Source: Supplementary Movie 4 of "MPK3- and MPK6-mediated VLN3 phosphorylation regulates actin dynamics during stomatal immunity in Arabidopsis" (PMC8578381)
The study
The authors ask how the actin-binding protein villin3 (VLN3) and the pathogen-responsive protein kinases MPK3 and MPK6 act on actin in Arabidopsis guard cells during defence against bacteria. Alongside plant experiments, they test purified proteins on actin filaments.

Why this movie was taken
It is one of a set of cell-free TIRF microscopy movies comparing VLN3 versions with and without kinase. Here the protein is VLN3 S779A, in which serine 779 is replaced by alanine so that this site cannot be phosphorylated, together with MPK3 activated by the kinase MKK5DD. Prepolymerised actin filaments labelled with Oregon green (shown in grey) were attached to the cover glass of a flow chamber; 1 nM VLN3 S779A with 10 µM free calcium was then perfused in. Single panel, one frame per second; the printed clock runs from 0 to 39 s. Scale bar 2 µm. The paper does not identify the small bright spot near the centre.

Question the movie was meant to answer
What, if anything, happens to individual actin filaments over time in the presence of this VLN3 version and activated MPK3?

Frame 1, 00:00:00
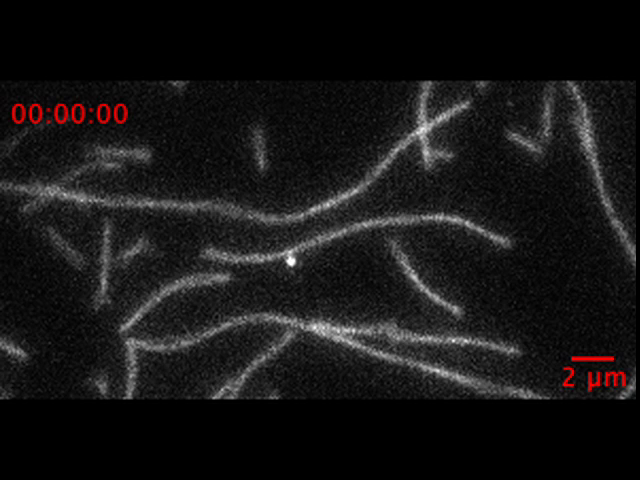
Purified actin filaments lie on glass here with no cell around them, so any change must come from the filaments and the few proteins supplied. Each filament is a polar, double-stranded helix of actin subunits, and Oregon green on the subunits makes its whole length visible. Villins are built from gelsolin-like domains plus a C-terminal headpiece. In other work, plant VLN3 responds to calcium and can bundle, sever and cap filaments [PMC3426786]; in a related lily protein, severing is thought to come from a gelsolin-like domain wedging between neighbouring subunits [PMC4654503]. The 10 µM calcium here should therefore permit severing. Activated MPK3 is present, but alanine at position 779 removes one site it could phosphorylate, so the experiment asks whether filaments still break when that site cannot be modified.

At clock zero the long filaments are mostly continuous and gently curved, a few of them spanning about 15 to 24 µm, with no clear series of gaps along them. Shorter pieces of a few micrometres are already present; they may come from polymerisation or handling, so they are not evidence of severing. Where filaments cross or run together the signal is stronger, as expected from overlap, though bundling cannot be excluded. The compact bright spot beside the central filament is unidentified, perhaps an actin aggregate. Severing would appear as a new gap within a filament, whereas depolymerisation would shorten it from an end.

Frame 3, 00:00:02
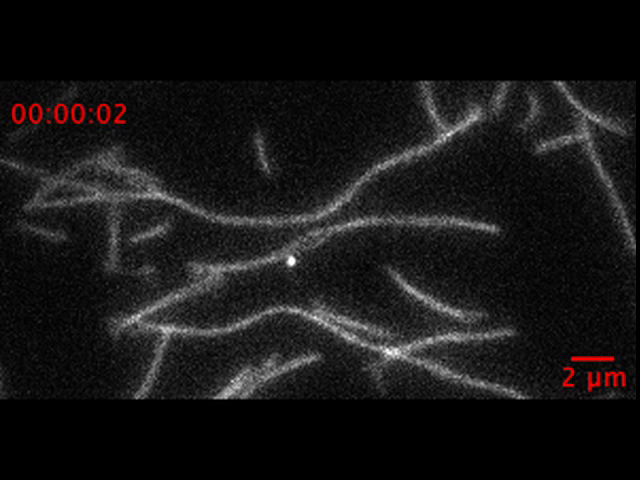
The filaments are mainly bending and swinging over these two seconds, with no unambiguous severing. Their shapes change every second, and free ends shift by up to about a micrometre in different directions, which suggests thermal motion of semiflexible polymers loosely tethered to glass; residual flow may add to it. The unidentified spot stays put while the central filament moves beside it, so it is probably stuck to the glass.

This motion sorts out filaments that had seemed joined. The upper long filament keeps its right end in view throughout; a second filament that crossed it there slides back until only its tip touches, so the fork was a crossing of two filaments. Below, the right-hand branch resolves into a roughly 6 µm filament and a shorter strand alongside the long one. The branch may have been severed, but the brighter kink there at clock zero also fits two overlapping ends, so VLN3 S779A activity is not yet established. The clearly traceable long filaments remain continuous.

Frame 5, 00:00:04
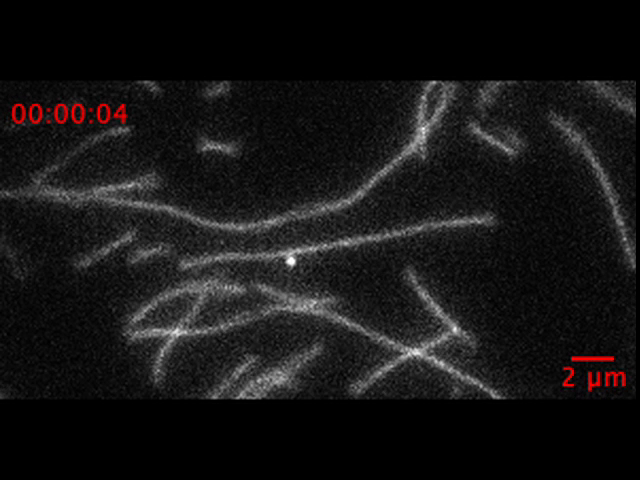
The actin filaments are still being reshaped by thermal bending and sliding, and I see no clear break in these two seconds. The central filament straightens beside the immobile spot, and its length stays near 15 µm, so it is neither breaking nor measurably shortening from its ends. As it moves, it parts from a strand of about 6 µm that had touched its left end. That end already looked forked, so two overlapping filaments coming apart is more likely than severing.

The lower long filament is harder to read: at 3 s a shorter strand overlies it, and by 4 s the two form a narrow X. The strand keeps its length of roughly 3.7 µm and the long filament still seems continuous beneath it, which favours sliding. The 6 µm piece to the right also shifts across the long filament at constant length, and a 2 µm fragment above swings through nearly 90°. These contacts are therefore loose, not stable bundles. Any severing by VLN3 S779A is not yet visible.

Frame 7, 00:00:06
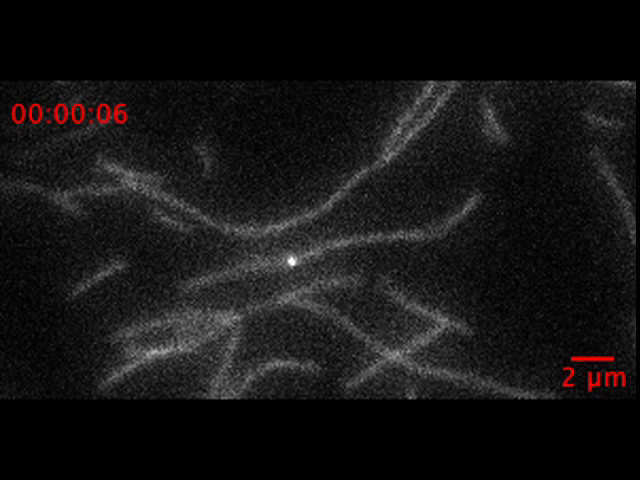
The upper long filament shows the first plausible severing event, though overlap is not excluded. At 4 s it seemed to run unbroken to the left edge; at 5 s it buckles into a blurred arch where the authors put an arrowhead, presumably marking a break. By 6 s it has a free end about a micrometre from the piece running off to the left. That recoil fits VLN3 S779A weakening subunit contacts until a bend parts them, but the fork already there at 4 s could mean two overlapping ends have slid apart.

The lower long filament now bends sharply where it meets the loose strand, which has pivoted again. Tight bends are costly for stiff actin, so a break may lie there, hidden by the strand.

The central filament keeps its roughly 15 µm although its right end curls, arguing against general shortening. Filaments everywhere dim and blur together, more likely from faster motion or lifting from the glass than from disassembly.

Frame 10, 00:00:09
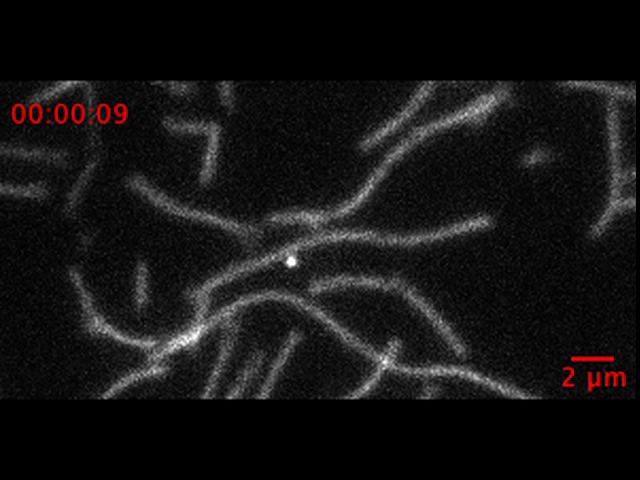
The upper long filament breaks between 8 and 9 s, the clearest severing so far. It stays continuous through its bend at 7 and 8 s, about 20 µm long, with the authors' arrowhead at the trough; at 9 s a piece of 6 to 7 µm and one of about 13 µm end there, swung out of line, and together they make up the former length. Unlike the earlier candidate, the filament itself showed no fork here, only a faint blur below it at 8 s, so an internal break is much likelier than sliding or depolymerisation from an end. VLN3 S779A has probably loosened subunit contacts so that bending opened the filament, though one break cannot exclude spontaneous or light-induced breakage. Its far left end seems to run on into another strand at 7 s and parts from it by 8 s, most likely touching ends.

The lower long filament runs smoothly from 7 s, so my suspicion of a hidden break there was probably wrong. To its right, two strands of about 4 µm now look like one arch, more likely touching ends than annealing. Filaments sharpen again by 9 s, confirming that the earlier dimming was not disassembly.

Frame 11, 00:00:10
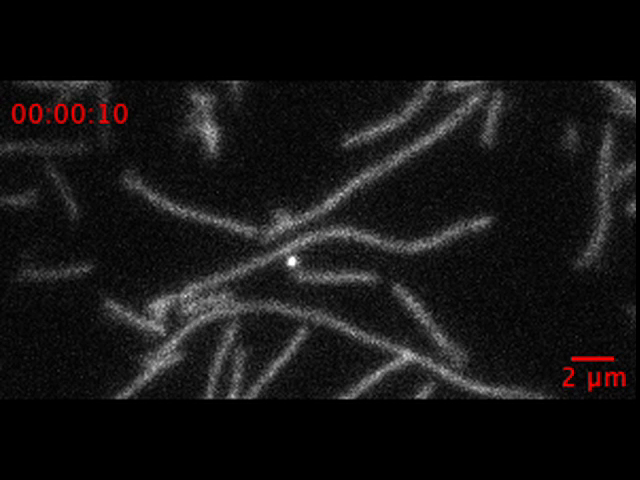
The upper filament's two halves stay separate at 10 s, although thermal motion has carried their new ends back to within about half a micrometre. The right half straightens, and the two meet at an angle rather than in one smooth curve, so there is no sign of annealing. This supports a real break between 8 and 9 s.

The arch to the right of the bright spot opens at its bend into strands of about 4 and 5 µm. Because two separate strands had met there, parting ends are likelier than new severing.

At lower left, the strong overlap disperses, again showing loose contact rather than a stable bundle. The curved strand entering it has also lost its continuity: two pieces of roughly 3 µm now lie apart where it was sharply kinked. VLN3 S779A may have severed it there, but the brighter kink could have been overlapping ends. The central and lower long filaments remain continuous.

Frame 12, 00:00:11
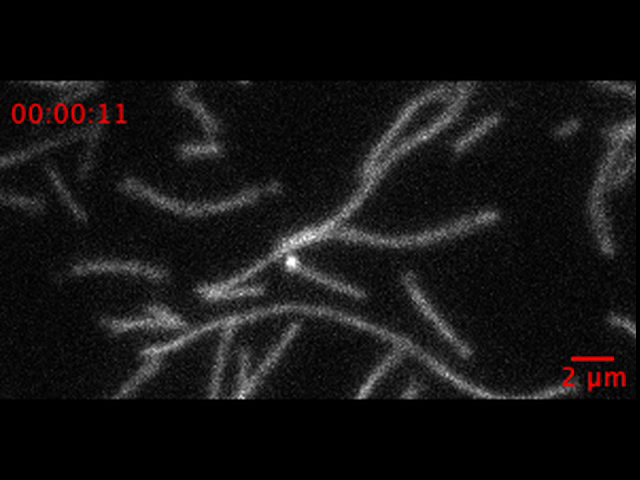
The upper filament's break now looks permanent over this interval: its two halves have drifted apart. The left half curves away, with its new end about 2 µm from its former partner, so no subunit contacts hold the ends together. The right half swings down against the central filament, and their signal doubles along roughly 3 µm. Its length stays near 12 µm, arguing against rapid depolymerisation from the severed end. VLN3 S779A could crosslink this parallel stretch, but one second of contact does not show a bundle. The central filament probably continues through it, at about 15 µm.

The lower long filament, which I had called continuous, now has a doubtful left side: its end projects past a separate strand running down and left. VLN3 S779A may have severed it there, but that site was already bright and forked at 10 s, so overlapping ends shifting apart is likelier. The strand beside the immobile spot pivots at nearly constant length, perhaps tethered there.

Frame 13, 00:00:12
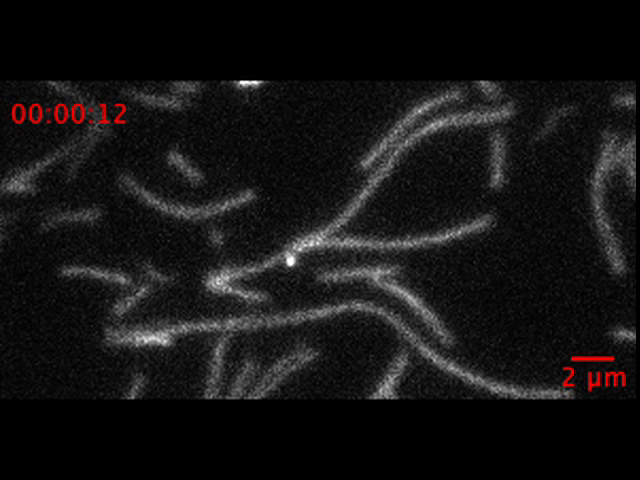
Thermal motion dominates this second, and no new severing is clear. The broken upper filament's right half peels partly off the central filament, shrinking their doubled stretch from about 3 µm to under 2 µm. This argues against a tight VLN3 S779A bundle. The right half stays at about 12 to 13 µm, so its severed end is not visibly losing subunits. The central filament, however, now measures about 14 to 14.5 µm, roughly a micrometre less than the 15.4 µm it kept to 6 s. Its left end lay in a tangle from 8 to 10 s and now meets a strand of about 2.5 µm at a sharp angle, so VLN3 S779A may have clipped a short piece off there, or overlap may still hide the tip. A separate strand of about 6 µm also parts from the right half higher up, most likely two overlapping filaments separating.

The roughly 4 µm strand beside the immobile spot has moved away at nearly constant length and touches its former arch partner again, so I was probably wrong that the spot tethers it.

Above the detached left half, a sharply angled strand has become two separate pieces. VLN3 S779A may have severed it at the bend, but touching ends parting is equally possible. The lower long filament remains continuous; its brighter left end probably reflects a short strand lying against it.

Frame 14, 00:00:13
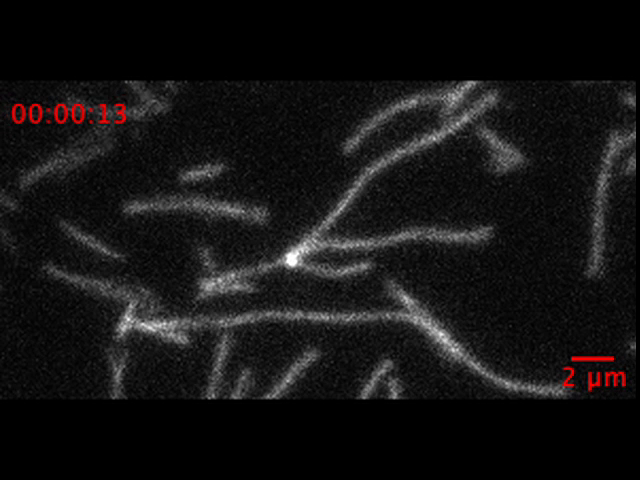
No new severing is clear at 13 s; thermal motion is still rearranging the actin pieces. Both halves of the upper filament hold their lengths. The detached left half relaxes from its curve into a nearly straight rod of about 6.5 µm, and the right half stays near 12 µm. Their severed ends are therefore not visibly losing subunits. The right half also keeps peeling from the central filament, leaving roughly a micrometre of overlap by the immobile spot, so VLN3 S779A has not fastened them into a stable bundle.

The two arch strands part completely at nearly constant lengths, confirming that they were separate filaments touching. One drifts back against the spot, while the other settles along the lower long filament and brightens about 3 µm of it by overlap. That filament now bends more sharply where the strand meets it. It probably remains continuous, but the overlap could hide a break; a gap when the strand moves off would reveal one.

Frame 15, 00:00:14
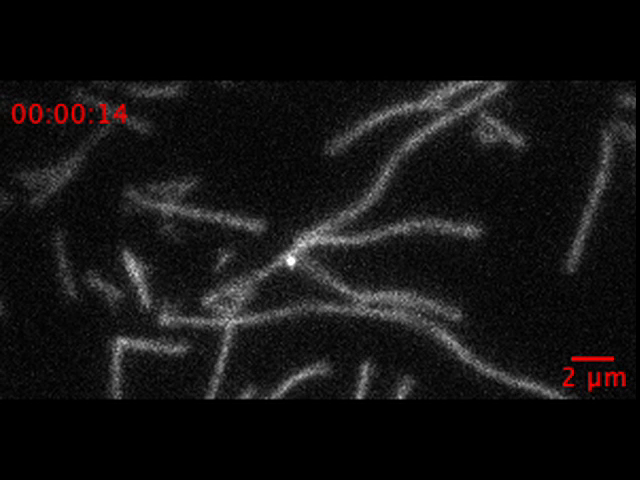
The lower long filament passes the test set in my last note. The overlying strand, about 5 µm long, has lifted away, and the filament is continuous through the former bend, so VLN3 S779A had not severed it there. The strand now meets its arch partner end to end near the bright spot, another reversible contact rather than a lasting bundle.

The best severing candidate lies at lower left: a strand of about 5 µm has gone, and separate pieces of roughly 1.5 and 2.7 µm lie nearby. These would nearly account for its length, but loose fragments met there at 13 s and moved too far in one second for parentage to be certain.

The lower long filament's left tip now appears about 1.5 µm further in. A neighbouring strand had extended that overlap, so separation or sliding is likelier than tip loss. The upper filament's halves remain near 6.5 and 12 µm, still without visible depolymerisation.

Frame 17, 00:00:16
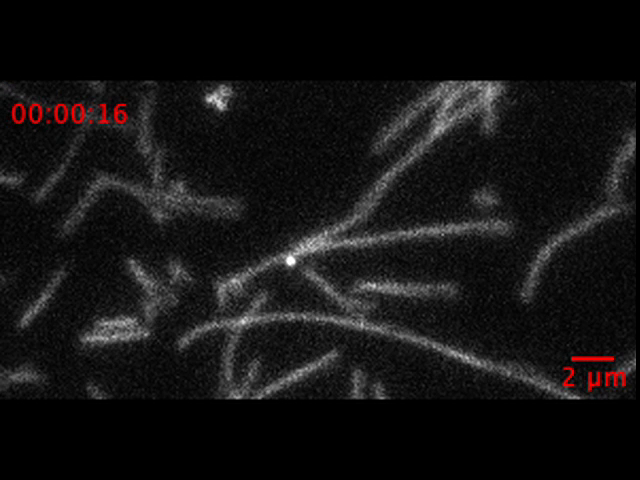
Brownian bending and sliding dominate these two seconds, and I see no clear new severing. The lower long filament shifts into one smooth arc, still about 19 µm within view, so neither breakage nor rapid tip loss is apparent. The upper filament's right half lifts its severed end off the central filament at 15 s and settles back by 16 s, still near 12 µm. That quick release again argues against a firm VLN3 S779A crosslink. The arch strands part once more, and the lower one straightens from a curve to a rod of about 4.5 µm.

The detached left half is now harder to judge: at 15 s it seems continuous with another strand, and by 16 s a spur and a blurred junction lie along it. VLN3 S779A may have cut it there, but a strand from above meets the same point, so crossing is at least as likely. At lower left, the right-angled corner seen at 14 s has gone and short pieces lie side by side. Its two arms were separate strands a second before they met, and a right angle is too tight for intact actin, so parted ends are likelier than severing.

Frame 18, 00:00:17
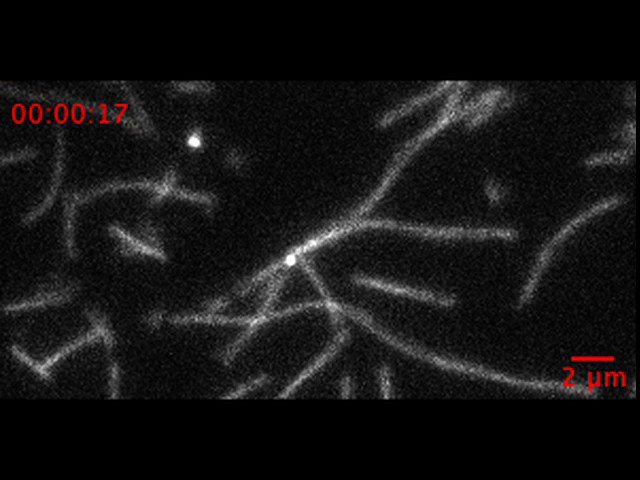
The filaments bend and slide strongly in this second, without a clear new break. The lower long filament changes from a smooth arc to a kinked S where a strand beneath the bright spot crosses it. It still appears continuous, about 20 µm within view, but the crossing could hide a break, so its next separation will be informative.

The central filament stays at roughly 14.5 µm, while the upper filament's right half lies along it again, lengthening the bright overlap to about 3.5 µm. VLN3 S779A could crosslink them there, but earlier contacts soon released.

My suspicion of a cut in the detached left half now weakens: about 6.5 µm is continuous through the formerly blurred junction, and the strand from above has moved off. At the far right, a filament that had seemed to bend upward at 16 s parts from its upper arm. It keeps the length of about 7 µm it already had as a separate filament at 15 s, so two touching ends have come apart and VLN3 S779A has not cut it.

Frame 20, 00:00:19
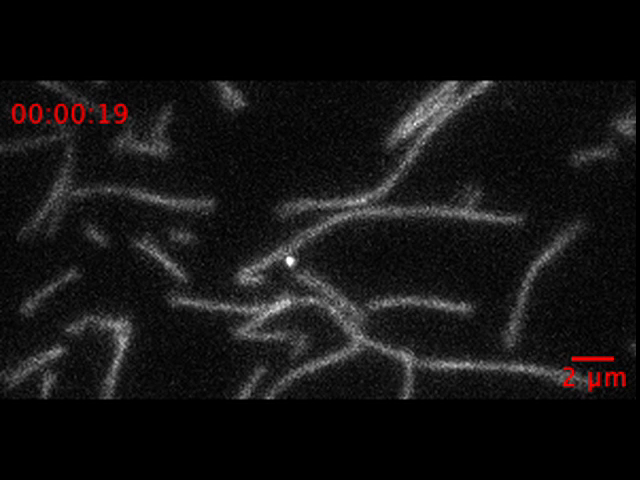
The lower long filament has not been severed where the strand crossed it: at 18 s the strand lifts off and the filament runs continuously beneath. By 19 s it is bent again where other strands touch it, with no visible gap.

The upper filament's right half has peeled off the central filament, leaving only a brief contact, so VLN3 S779A had not locked them together. The right half remains about 12 µm, the left half about 6.5 to 7 µm and the central filament about 14.5 µm, as it has been since 12 s. The central filament's earlier loss of about a micrometre was therefore a single step, not the start of steady shortening from an end.

At far right, the filament and its neighbouring 2 µm fragment seem to line up at 18 s and part again by 19 s, another end contact that does not hold; the filament stays near 7 µm.

A new candidate lies below the bright spot. A strand of about 5 µm is followed by a sharp V, too tight for an intact actin filament, so it is probably two pieces meeting. VLN3 S779A may have cut it, but the arms total more than 6 µm and the signal at 18 s is doubled, so a second strand is likelier.

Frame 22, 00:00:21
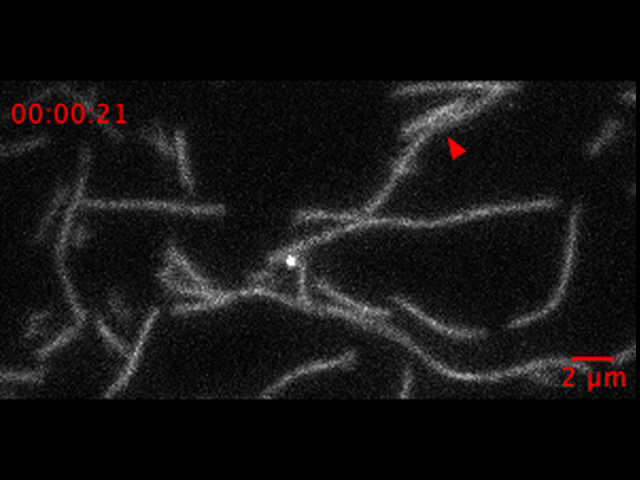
The upper filament's right half may be breaking again, this time near its upper end, but the cut is not yet resolved. It follows a smooth curve at 20 s. By 21 s it bends abruptly beside the authors' new arrowhead, where short strands lie against it. VLN3 S779A may have weakened subunit contacts at that bend, but a crossing strand could create the same kink; recoiling ends or a gap would settle it. Its lower end still crosses the central filament without a lasting bundle forming.

The V below the bright spot has gone. At 20 s two pieces of about 3 µm lie apart there, supporting two separate filaments by then, though not showing whether one strand was cut. The lower long filament again proves continuous where strands touched it, over about 22 µm. The far-right filament curls into a J without breaking, so bending alone does not promptly sever actin here. At lower left, the corner has opened into separate pieces, with severing and parted ends both possible.

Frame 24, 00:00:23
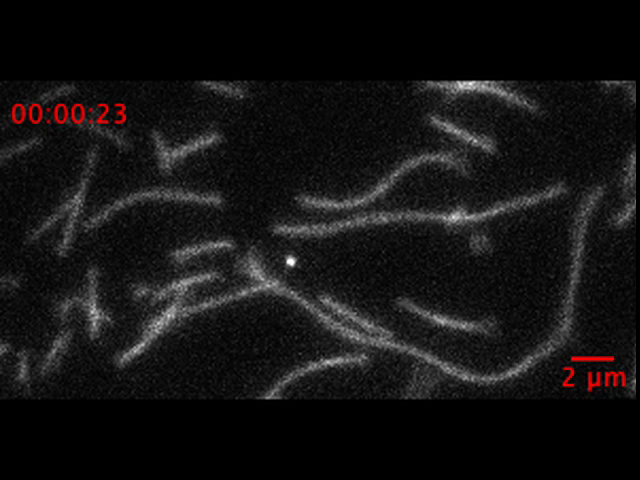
The upper filament's right half has broken again, settling the kink I could not resolve before. At 22 s it still reaches the tangle of short strands near the arrowhead; by 23 s it ends freely about a micrometre from the nearest piece, as a separate S-shaped filament of roughly 8.5 to 9 µm instead of 12. Lost contact with an overlapping strand alone would not explain that shortening, and stepwise loss of subunits would be unlikely to remove about 3 µm so fast. VLN3 S779A has therefore probably severed it at the bend, though the tangle hid the moment itself. It has also left the central filament, so again no stable bundle formed.

On the left, a curved filament of about 8 µm seen at 21 s becomes two pieces of 4 to 5 µm by 22 s. This is probably not a cut: at 20 s a rod of about 5 µm and a strand of about 3.5 µm lay apart there, so the curve was most likely their ends meeting for a second.

The lower long filament now seems continuous with the far-right one. They were separate at 22 s, so end contact is likelier than annealing.

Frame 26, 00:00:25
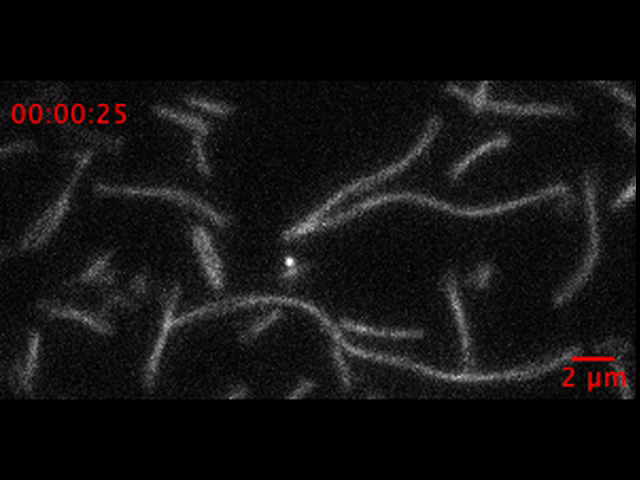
End contact, rather than annealing, explains the link I noted at 23 s between the lower long filament and its far-right neighbour: they part by 24 s and move further apart by 25 s, at about 20 and 6 µm. At left, the lower filament's doubled end opens into a Y with a separate strand of nearly 5 µm, again loose overlap.

The upper filament's new 8.5 to 9 µm piece is not losing obvious length from its severed end. That end touches a strand of about 3 µm at 24 s, at a sharp angle, then separates. The two lengths add up to roughly the original 12 µm, so the strand may be the piece VLN3 S779A cut off, though its parentage is uncertain. The longer piece falls onto the central filament and largely peels away, joined only near their left ends.

Below the lower filament, a smooth curve kinks at 24 s and is replaced by shorter strands. Severing is possible, but overlapping strands obscure it.

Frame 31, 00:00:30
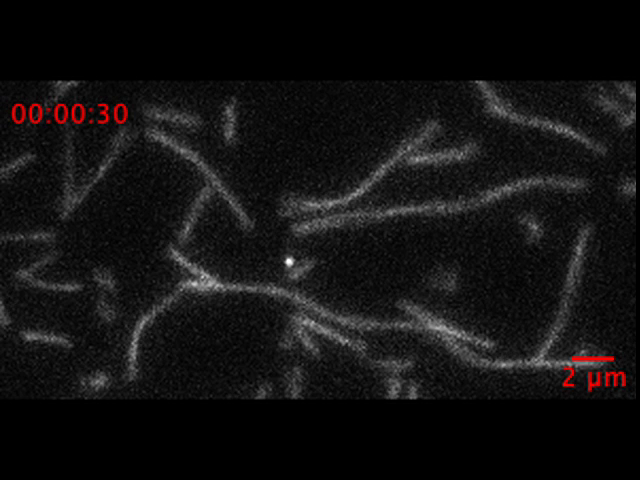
I see no convincing new severing between 25 and 30 s, although bending and collisions continue; this fits breakage as a chance event rather than steady loss of subunits. The upper filament's newer piece stays near 8.5 to 9 µm, its detached left half near 6.5 to 7 µm and the central filament between 14 and 15 µm, the length it has had since about 12 s. The ends VLN3 S779A probably created are therefore still not visibly shrinking seconds after the cuts.

The lower long filament kinks sharply at 29 s where strands cross it, yet remains traceable at 30 s. The far-right filament touches the central one's end at 26 to 27 s, then swings away intact at about 7 µm.

Two short strands left of the bright spot argue most clearly against stable bundling: they lie side by side at 25 s, cross at 27 s, line up end to end at 29 s and part by 30 s. The upper piece likewise touches and leaves the central filament, so VLN3 S779A shows no lasting crosslinks here.

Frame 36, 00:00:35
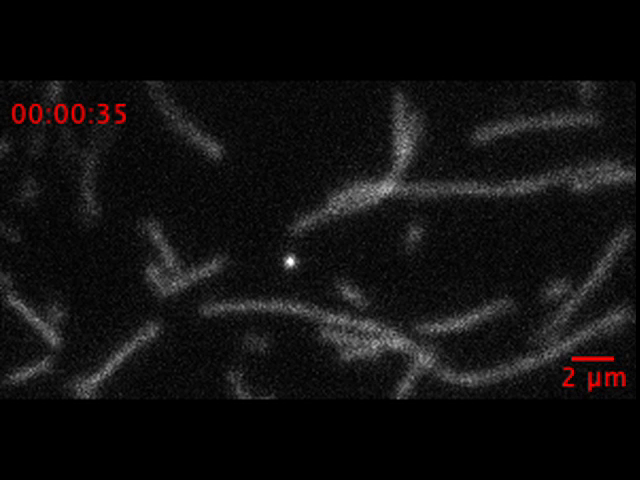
No severing is unambiguous over these five seconds; the actin pieces mainly bend, slide and exchange partners. At upper right, a filament that seems to kink and run out of view at 30 s has, by 31 s, a free end near that kink and a length of about 6 µm. It already lay there as a separate piece of about 6 µm at 29 s, so VLN3 S779A probably did not cut it; its end had met another strand and parted again.

The lower long filament loses its curved left arm by 31 s. That arm drifts off as a strand of about 5 µm, while the main filament stays near 21 µm, so lost end contact is likelier than a cut.

The upper filament's 8.5 µm piece crosses the central filament, separates at 32 s, then lies along its left end by 34 s. At 35 s it appears to turn sharply upward. That bend could hide a break, but a short strand beside it and defocus obscure it. These contacts still look reversible, with no rapid end loss.

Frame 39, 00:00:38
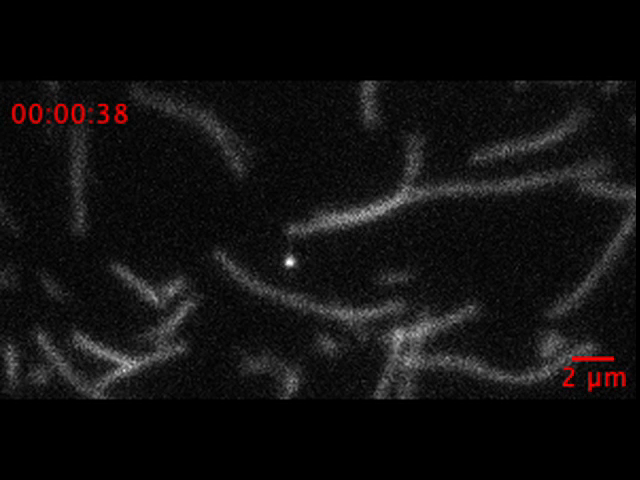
The lower long filament breaks in the middle, the clearest severing since the upper filament's cuts. It is continuous at 35 s and sharply bent at 36 s. At 37 s its left part lines up with a loose strand beside the authors' arrowhead, and by 38 s it ends freely, over a micrometre from the tangle where the right part begins. Pieces of roughly 9 to 10 µm each nearly account for the former 21 µm, so an internal cut fits better than loss from an end. VLN3 S779A has probably weakened subunit contacts at the strained bend, though crossing strands hide the exact moment.

My suspected break in the upper 8.5 µm piece now looks unlikely: about 6 µm along the central filament plus its nearly 3 µm upward arm make its full length. Their left ends splay at 36 to 37 s before aligning closely again. This contact has lasted longer than earlier ones, so crosslinking is possible, but no stable bundle is shown.

